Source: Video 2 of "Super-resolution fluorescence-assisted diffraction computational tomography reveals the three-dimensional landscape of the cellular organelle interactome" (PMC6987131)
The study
The authors combine label-free three-dimensional optical diffraction tomography (ODT), which maps refractive index, with two-dimensional super-resolution fluorescence (Hessian SIM), and use it to look at organelles in living cells, mainly COS-7 (African green monkey kidney line).

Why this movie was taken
It belongs to the section on following mitosis, a process sensitive to light damage, with ODT alone. A COS-7 cell with no fluorescent label is shown in a single grey panel, apparently one Z plane through the nuclear region (as in Fig. 2g). Grey level is refractive index difference (Δn, bar from -0.013 to 0.027); brighter means higher index, generally denser material. No marker identifies any structure. Scale bar 2 µm. The printed clock runs from 00:00 to 20:45, read as min:s, about 5 s per frame over 250 frames. Timing is unsure: the supplementary table seems to give 3 s acquisition plus a 7 s pause, which would make the real duration about twice as long.

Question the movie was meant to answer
Without labels, what changes can be seen in the nucleus and its surroundings over time around cell division?

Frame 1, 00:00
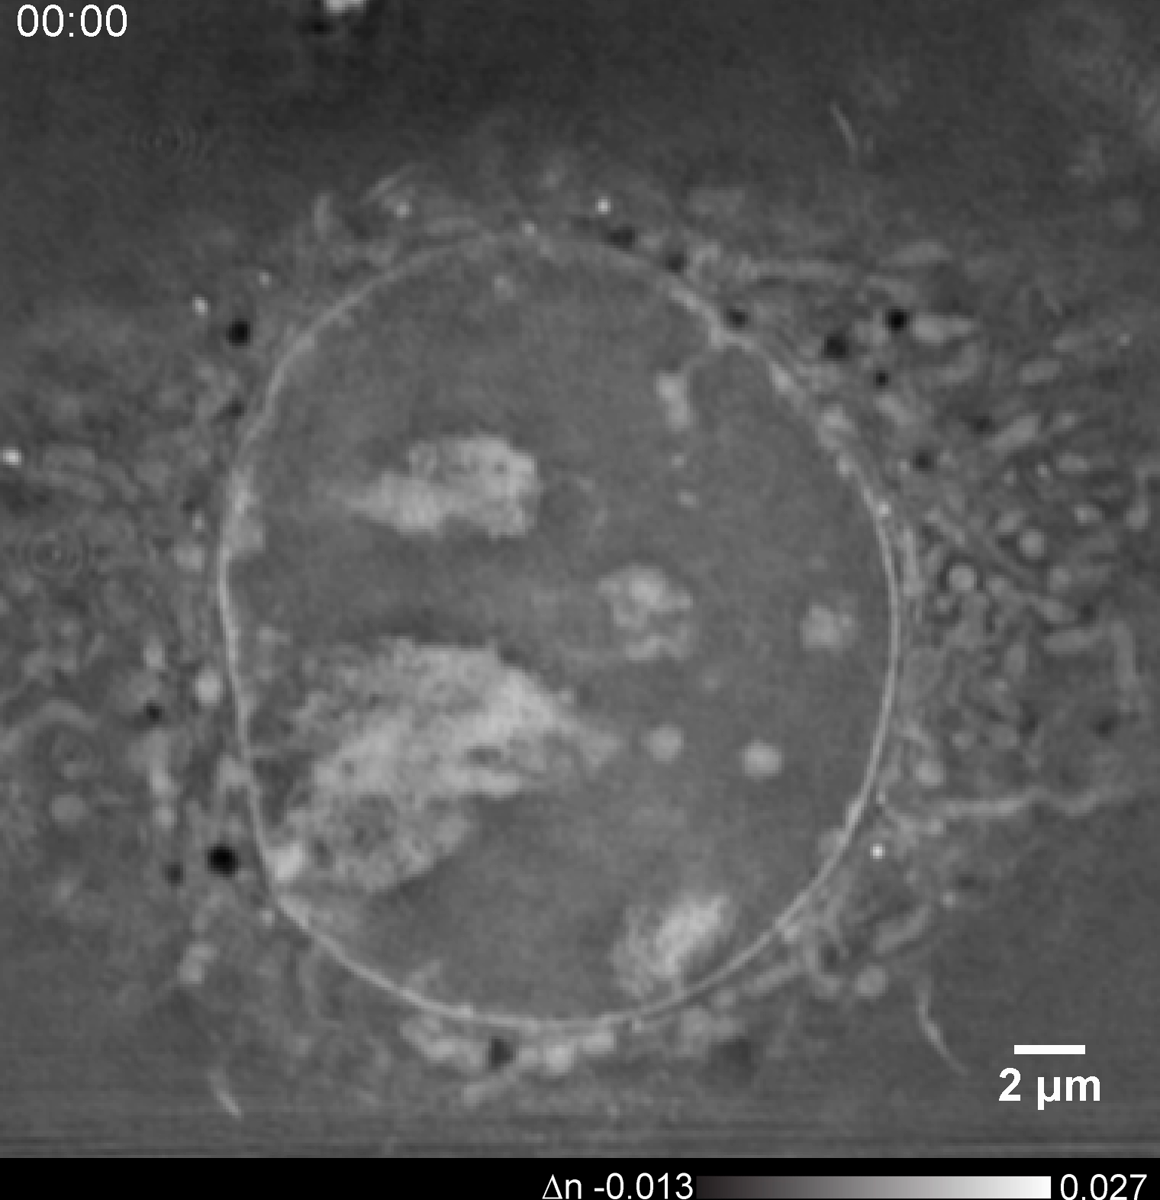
This COS-7 cell still has a closed nucleus, so it is in interphase or at most very early prophase. The nuclear envelope, the double membrane with its lamina and attached chromatin, forms an unbroken dense rim around a nucleus roughly 19 by 22 µm. Inside, the nucleoplasm is fairly even, with no condensed chromosome threads resolved in this plane. The dense, ragged bodies are most likely nucleoli, where ribosomal RNA is made and packed with protein into ribosome precursors. The largest is porous, with low-index gaps, and several smaller bodies lie apart from it; without a marker, some could be chromatin clumps. Near the rim, a thin strand running inward to a small dense body may be an envelope fold.

Around the nucleus, the cytoplasm is crowded with rods and threads that are probably mitochondria, small very dense dots that may be lipid droplets, and round low-index vesicles that are probably fluid-filled.

In other mammalian cells, entry into mitosis condenses chromatin, stops ribosomal transcription, disperses nucleoli and then dismantles the envelope. The movie asks whether refractive index alone can follow such changes, with little light stress. One frame cannot say whether these nucleoli are stable or already being remodelled.

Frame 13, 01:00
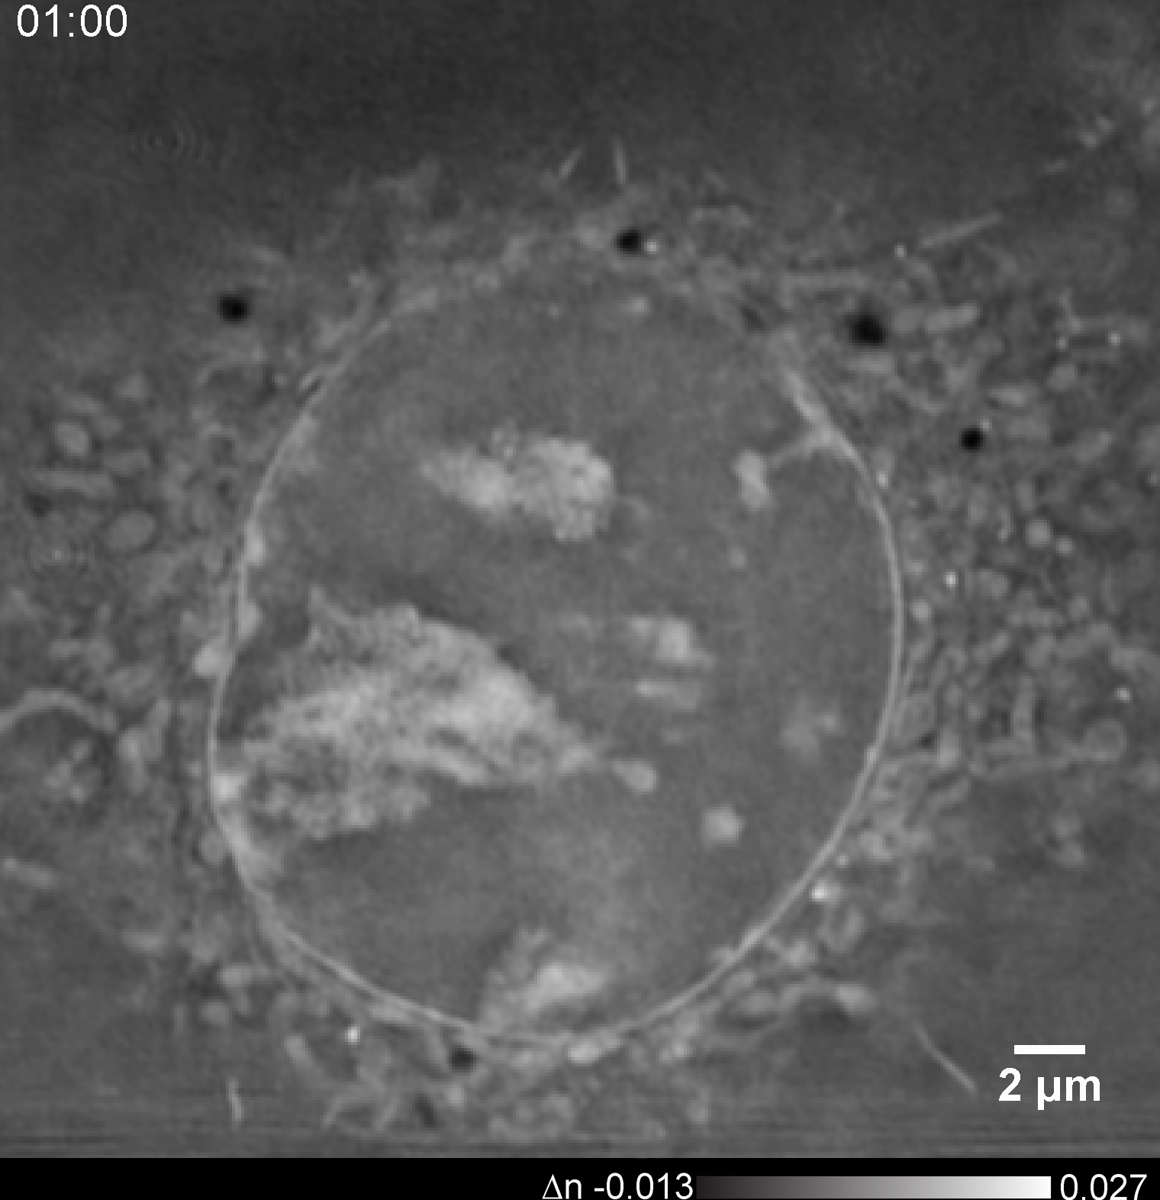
The cell is turning its nucleus clockwise within the cytoplasm, by about 20° in one printed minute. The nucleoli, the inner strand and the dense patch on the rim travel round together in roughly constant order, while thin filaments at the cell's lower edge stay put, so the whole cell is not turning. On the left, a low-index vesicle moves down past the envelope as the envelope's own patch moves up. In other cells, dynein pulling on the envelope along microtubules rotates the nucleus; that is probably the motor here, though nothing is labelled. The strand staying joined to the rim favours an envelope fold.

The envelope dents briefly on that side but stays closed, and no chromosome threads appear. The nucleoli persist; the central one looks split and the largest has a smaller lower lobe, but tilt through the imaging plane could explain both. So there is still no sign of mitotic entry.

Outside the upper right envelope, two low-index vesicles meet and one larger one remains, probably fusion, though overlap is possible.

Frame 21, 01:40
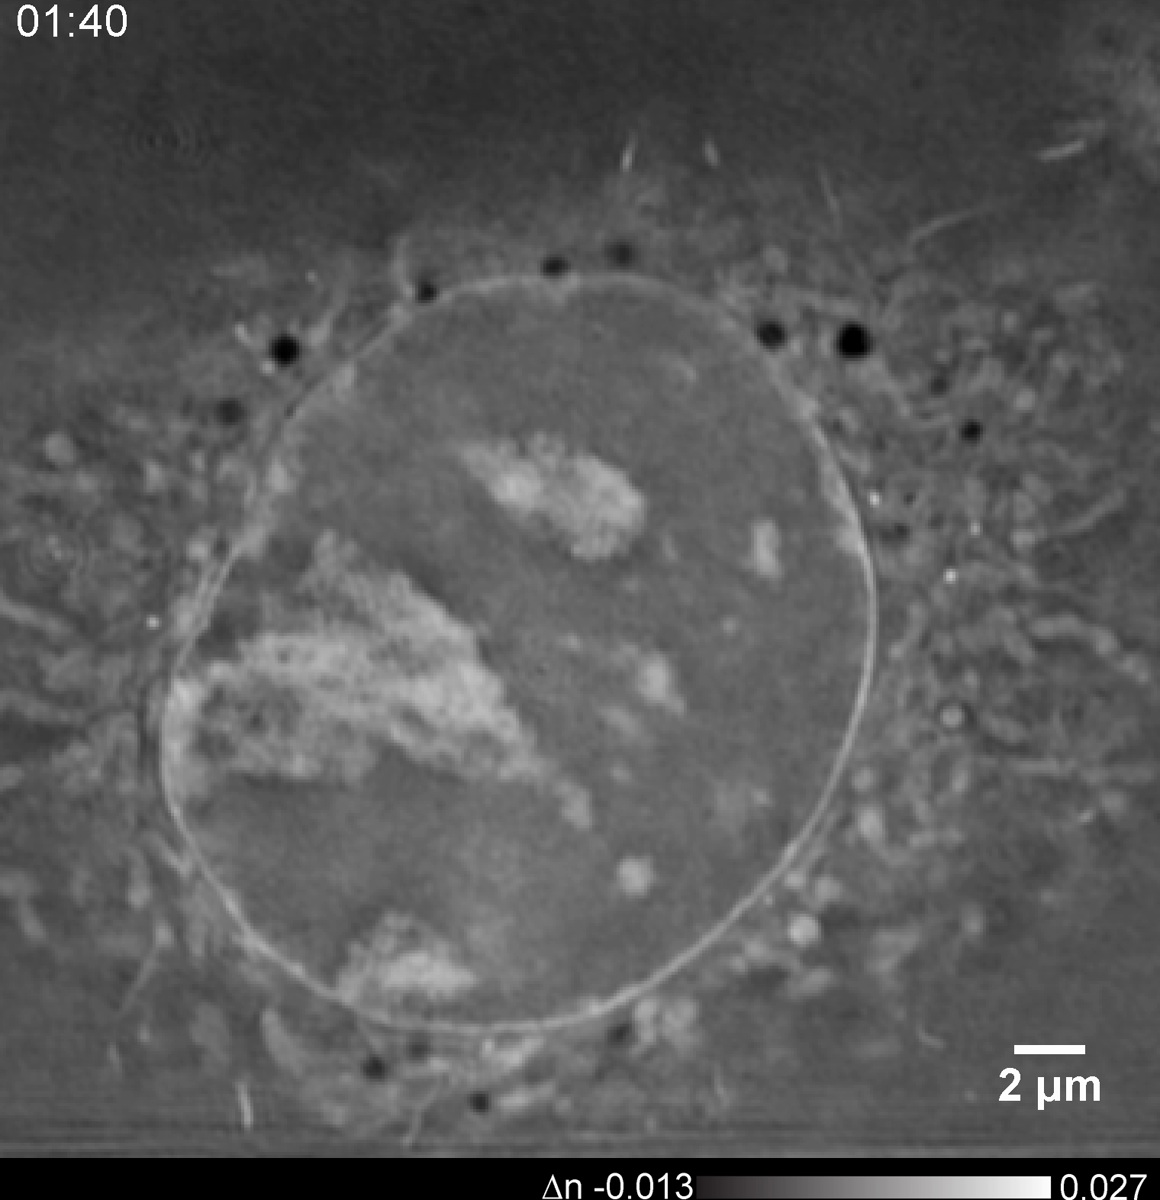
The cell keeps turning its nucleus clockwise, by roughly another 15° in 40 printed seconds, mostly in the second half, and the nucleus also slides about 1 µm to the left. Nucleoli on every side of it advance by similar angles, so they ride in a nearly solid body and are not migrating through the nucleoplasm. Continued turning in one direction fits a sustained bias in motor pull, probably dynein, though unequal actin forces remain possible.

The strand running inward from the rim vanishes while its small dense body persists. It probably tilted out of plane, but detachment cannot be excluded, so its identity as an envelope fold stays open. The envelope flattens at the upper left yet remains closed, no chromosome threads appear, and the large nucleolus stays porous with its tail: still no mitotic entry.

More low-index vesicles now lie close to the envelope, several along its top. They could be endosomes or macropinosomes carried inward, or vesicles entering this plane.

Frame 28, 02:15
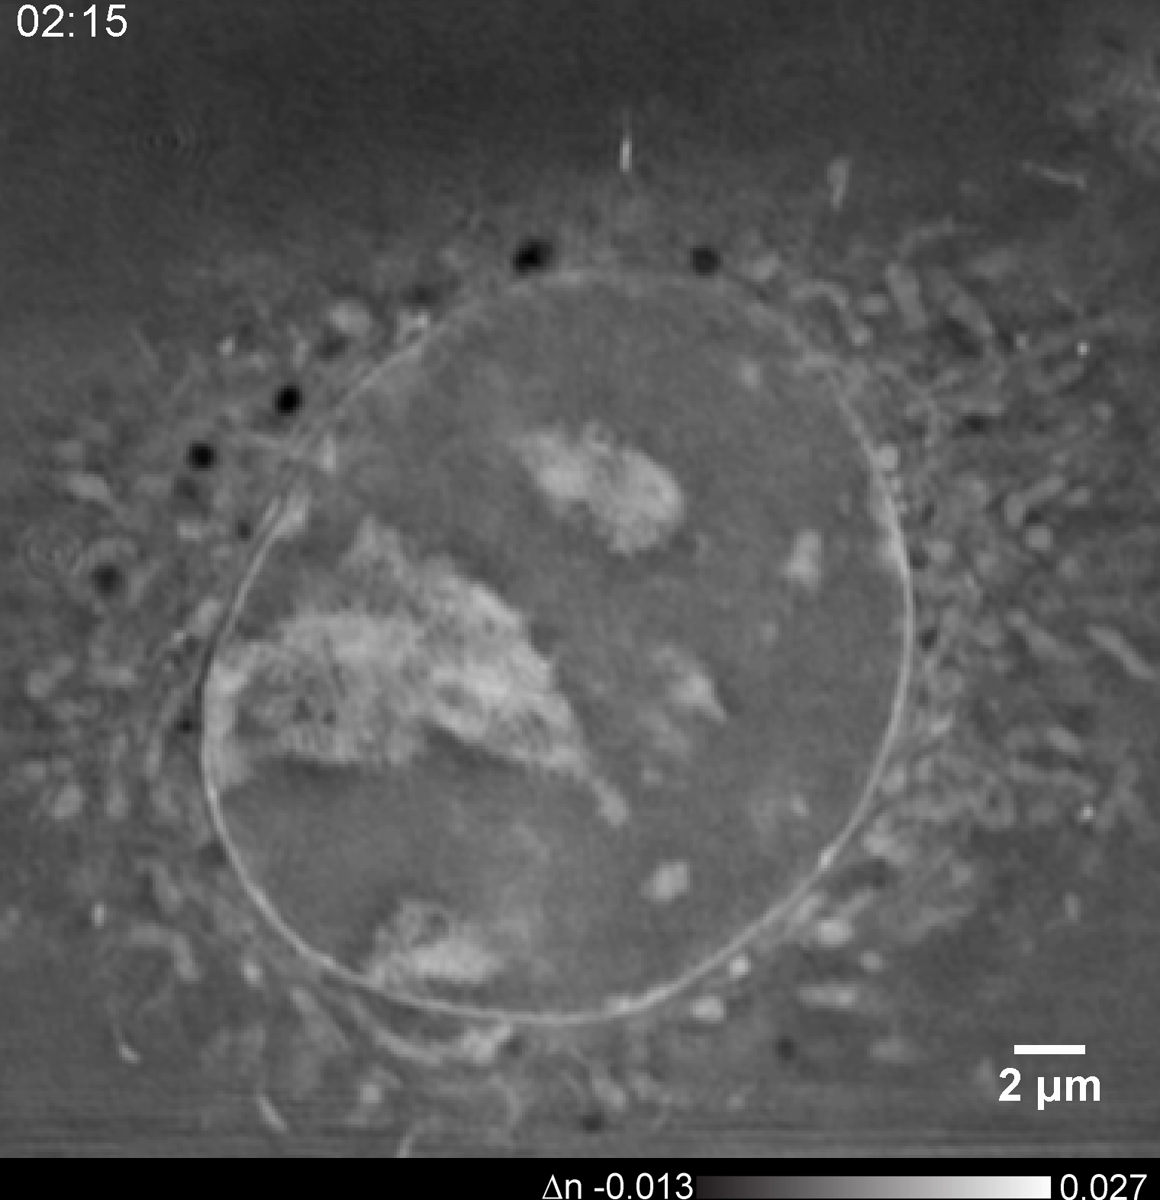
The cell has almost stopped turning its nucleus: the nucleoli advance only about 2–3° clockwise in 35 printed seconds, while the whole nucleus slides back to the right by about 1 µm, undoing the earlier leftward shift. This weakens my suggestion of a sustained directional pull. A shifting balance of forces fits better, probably dynein on microtubules together with actin, and the cytoskeleton can evidently move the nucleus without spinning it.

With little rotation to confuse the view, the nucleoli keep their outlines: the largest stays porous with its tail, and the upper one keeps its two lobes. The envelope stays closed, though its upper-left stretch is still indistinct, and no chromosome threads appear. There is still no sign of mitotic entry.

Outside, one low-index vesicle travels nearly 3 µm leftward over the top of the envelope, against the nucleus's motion, so it is probably carried on a cytoskeletal track. Its larger neighbour drifts away and fades, probably leaving this plane, though shrinkage or fusion is possible.

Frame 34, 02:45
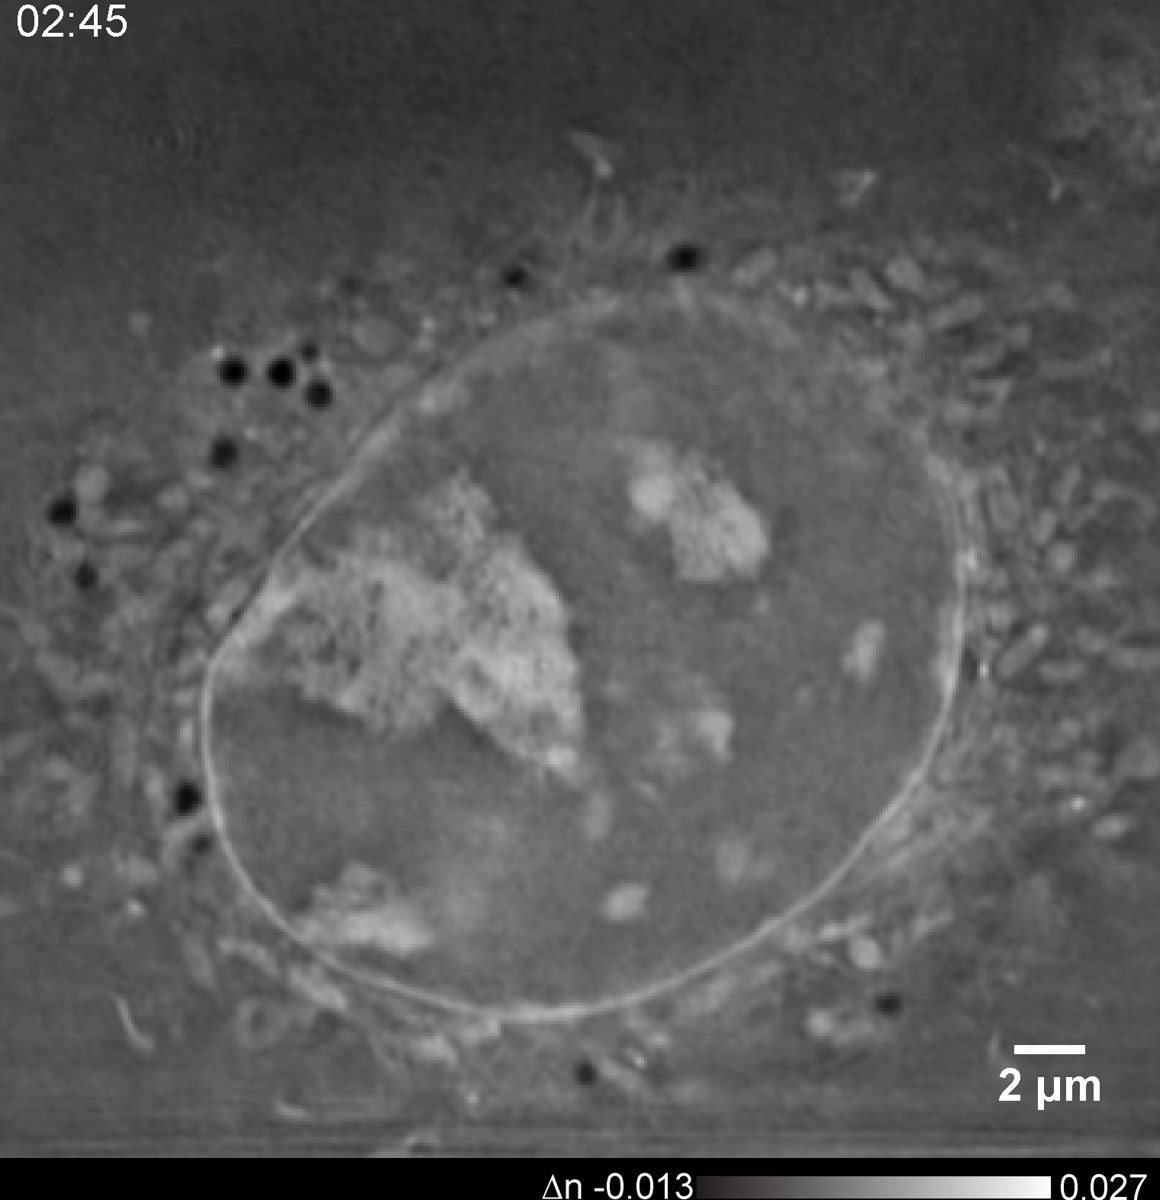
The cell resumes turning its nucleus clockwise: nucleoli on several sides advance about 15–20° in 30 printed seconds, faster in the second half. Rotation therefore comes in bouts, which fits intermittent motor pulling, probably by dynein.

The nucleus also changes shape, its right side moving outward by about 1.5 µm while the upper-left envelope flattens into a nearly straight edge. Because that flat face stays beside the same cytoplasm while the contents turn past it, cytoskeletal force from outside probably imposes it, although tilt could contribute.

The tail of the large nucleolus now looks separate, most simply because the link has left the plane. The envelope remains closed and no chromosome threads appear, so there is still no mitotic entry.

Low-index vesicles gather beside the flattened face. Two that seemed joined part again, so they touched or overlapped without lasting fusion. This makes my earlier "probably fusion" at the upper right less secure.

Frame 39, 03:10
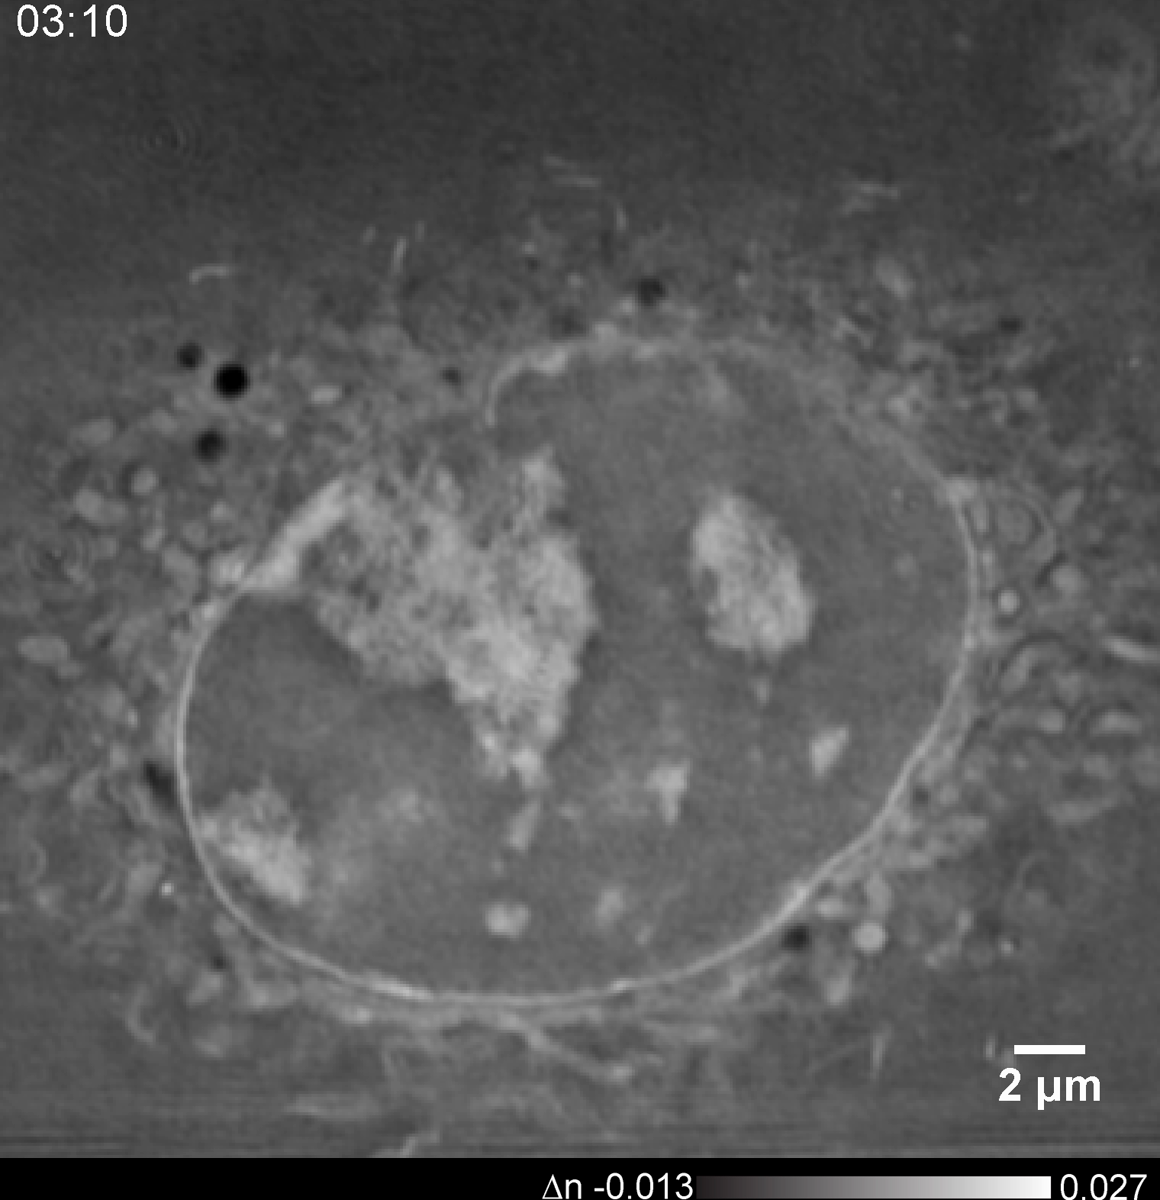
The cell keeps turning its nucleus clockwise, by about 20° in 25 printed seconds, with nucleoli on every side advancing by similar angles. It also deforms it: the top moves down roughly 1.5 µm while the nucleus widens by about 1 µm.

In the last 10 s, the flattened upper-left face becomes a notch. Its upper lip curls inward, and the rim is lost for about 2 µm between that lip and the dense patch where the large nucleolus meets the envelope. The notch forms beside the same cytoplasm while the contents turn past it, which supports my idea of external cytoskeletal force. In other cells, dynein on microtubules folds the envelope in late prophase before it tears, but interphase nuclei indent too. An infolding that leaves the plane is the likelier reading; rupture is possible, though nucleoplasm and cytoplasm remain distinct elsewhere.

The nucleoli persist, the upper one now a single oval, perhaps through tilt, and no chromosome threads appear. Mitotic entry is still not shown, but this envelope site deserves watching.

